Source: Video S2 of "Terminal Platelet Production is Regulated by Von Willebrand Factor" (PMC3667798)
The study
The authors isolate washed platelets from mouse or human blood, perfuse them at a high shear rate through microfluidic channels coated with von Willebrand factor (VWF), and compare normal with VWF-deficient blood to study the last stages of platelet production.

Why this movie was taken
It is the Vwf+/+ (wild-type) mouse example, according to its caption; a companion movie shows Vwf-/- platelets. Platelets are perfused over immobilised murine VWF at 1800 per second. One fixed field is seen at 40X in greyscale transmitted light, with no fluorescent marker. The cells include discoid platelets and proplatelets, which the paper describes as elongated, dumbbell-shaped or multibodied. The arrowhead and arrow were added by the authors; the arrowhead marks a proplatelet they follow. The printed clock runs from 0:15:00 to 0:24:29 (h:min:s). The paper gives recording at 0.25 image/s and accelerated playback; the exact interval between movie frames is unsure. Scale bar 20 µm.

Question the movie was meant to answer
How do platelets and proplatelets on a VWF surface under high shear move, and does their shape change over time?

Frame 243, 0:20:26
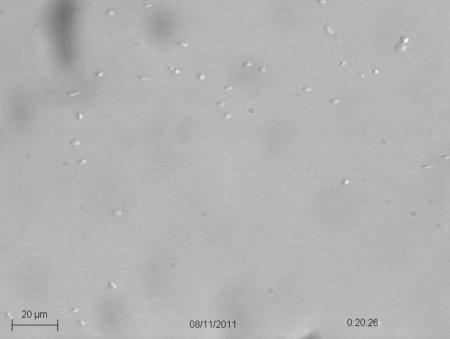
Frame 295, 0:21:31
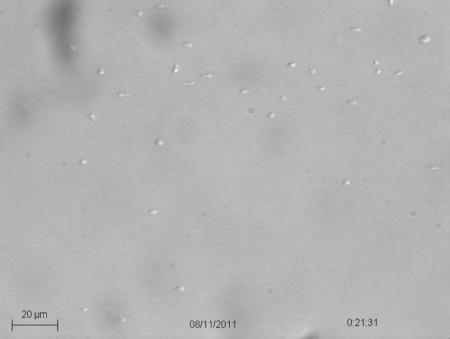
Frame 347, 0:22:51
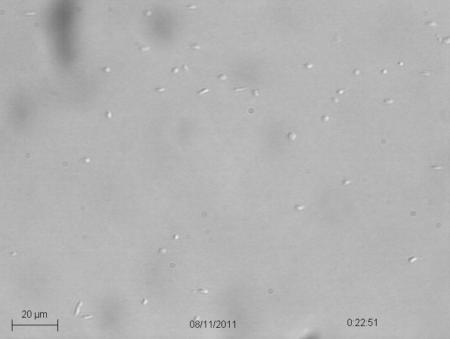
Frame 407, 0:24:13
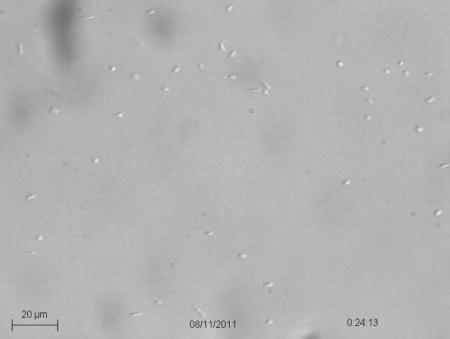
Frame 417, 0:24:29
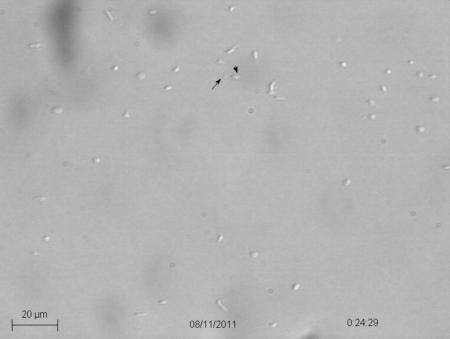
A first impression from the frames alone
The same cell elongates twice, both times while nearly held in place. The marked cell is compact at 0:20:26, elongated from about 0:20:36 to 0:21:31, compact again by 0:22:10, and then extended a second time with a rear body from about 0:24:00. Both elongations occur while it creeps slowly. Reversible interconversion between round preplatelets and barbells is known from other work. The inference is that firm tethering at one end lets drag draw the cell out, and losing that tether lets it recoil, so adhesion state would set shape. Rotation of a disc could explain the first episode but fits the separated rear body poorly.

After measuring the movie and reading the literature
One platelet stretches, springs back, then trails a bead
Under fast flow, one mouse platelet whose back end stayed in place stretched slowly and then shortened within seconds, and later trailed a small bead behind a compact body; its authors had already described most of this sequence.

The needed tests come first. Abruptly changing shear on a held cell cannot be done with a recorded movie. The test across cells, which can be done, does not support a rule that holding a cell makes it elongate. In the main movie 3.7% of 219 held segments lengthened against 2.6% of 534 moving ones; in the Vwf-/- movie it was 0 of 106 against 4.0% of 871 (p=0.89 and 0.80 for length change). Within-track correlations were tiny (-0.06) or nil (+0.02), and the human movie gave too few tracks. The tracker often merged touching cells, so a weak effect could be missed.

What remains concerns one cell. Of its two claimed elongations, one is confirmed as a lengthening of the body while held.

The cell is compact and creeping before frame 243 (length 11.2 px, 0.41 px per frame). It flips at frames 245-246. Its rear edge then stays at x=200 px to about frame 299 while its front moves on by about 3 px. Length climbs to 14.6 px, roughly 5 to 6.4 µm, in about half a minute. The rear then slips, and length is back to 11.1 px by frame 316, mostly within a few seconds. Rear anchoring with drag fits best. Against a clean stretch, the area is not constant, a flip came first, and a second cell lay against the rear from about frame 300 until release. Unfolding of a folded proplatelet remains a serious rival.

In the second episode the body does not lengthen. A faint bead appears behind it at about frames 389-394 and hardly moves while the body creeps on. Front speed is 0.16 px per frame, inside the 0.11-0.19 range of the preceding compact phase, so 'nearly held' does not distinguish it. One Vwf-/- cell and one human cell, both hand-picked, show a growing thin tail from a nearly fixed point. Force, bond and cytoskeletal cause are untested in all three.

The source paper already describes this cell condensing, extending again and growing a small discoid extension at 24'05" (Video S2 caption). I opened Figures 1, 2 and 7 and supplement S1; Figures 3-6 and supplement S2 are known to me only by caption. Anchoring plus flow elongating cells on VWF is published for megakaryocytes (PMC4761988). What is left is the pinned rear edge and fast shortening in one cell, so interest is low.

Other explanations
1. Unfolding of an already elongated, folded proplatelet, then refolding (about 30%; can coexist with rear pinning). For: the flip, the bent outline at frames 251-259, the S3 caption's folding 'like a knot' and unfolding, a human cell bending and straightening. Against: no fold visible in frames 199-243, but resolution cannot exclude one.
2. Rotation of a rigid disc as the whole account of episode 1 (about 10%). For: flip at frame 245; area not constant; rotating cells mimic lengthening in tracks 47 and 273. Against: length 30% above the compact value, growing over about 30 s with the rear edge fixed.
3. Dislodging by the neighbouring cell contributes to the end of episode 1 (about 50%): contact from about frame 300 to 313.
4. Active microtubule-driven preplatelet/barbell change: untested here.
5. Rear spot is a separate object or debris (about 15%): it appears in line with the body and no separate arrival was seen.
6. Splice or frozen-frame artefact: excluded, because the changes occur in live frames.

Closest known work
Nearest, opened: PMC3667798 (source). Same cell and the same extended/condensed/extended/bead sequence, read there as proplatelet reorganisation and possible release. Left as new: the pinned rear edge with front-only lengthening, and the fast shortening, in one cell.
PMC4761988 (opened by keyword passages): megakaryocytes anchored on VWF-coated pillars are elongated by flow and break between beads; a length trace (n=1) lists anchoring, dissociation and retraction of the residual chain. Same anchor-plus-flow principle; different cell, scale and geometry.
PMC7614665 (opened by keyword passage): preplatelet and barbell forms on blood smears, not reversal under flow.
From memory only, not found by search, so untested: Dopheide 2002 and Reininger 2006 (membrane tethers from platelets on VWF at high shear), Thon 2010 (reversible preplatelet/proplatelet conversion).

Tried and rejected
1. Speed versus length between tracks: rho +0.15 (p=0.07, n=142, main), +0.06 (p=0.22, n=354, S1), -0.24 (p=0.17, n=34, S3). Within tracks: median rho -0.06 in main (55 of 88 negative, p=0.01; right direction, tiny), +0.02 in S1 (n=164, p=0.76), +0.24 in S3 (n=4, all positive, too few). The method does detect episode 1 (rho -0.71) but not frames 316-397 (-0.11).
2. Lengthening of at least 2 px in 10-frame segments, held versus moving: 3.7% of 219 versus 2.6% of 534 (main); 0 of 106 versus 4.0% of 871 (S1, opposite to the idea). Length-change distributions do not differ (p=0.89, 0.80).
3. Automatic count of 'rear-pinned stretch' (25 main, 15 S1) discarded: of 11 viewed, including the marked cell, many were touching cells merged by segmentation or rotating cells.
4. Front/rear edge asymmetry not used, because drift alone produces it.
5. A check was a syntax error. The rear-spot listing in a check stopped at frame 395; later positions rest on images and kymograph.

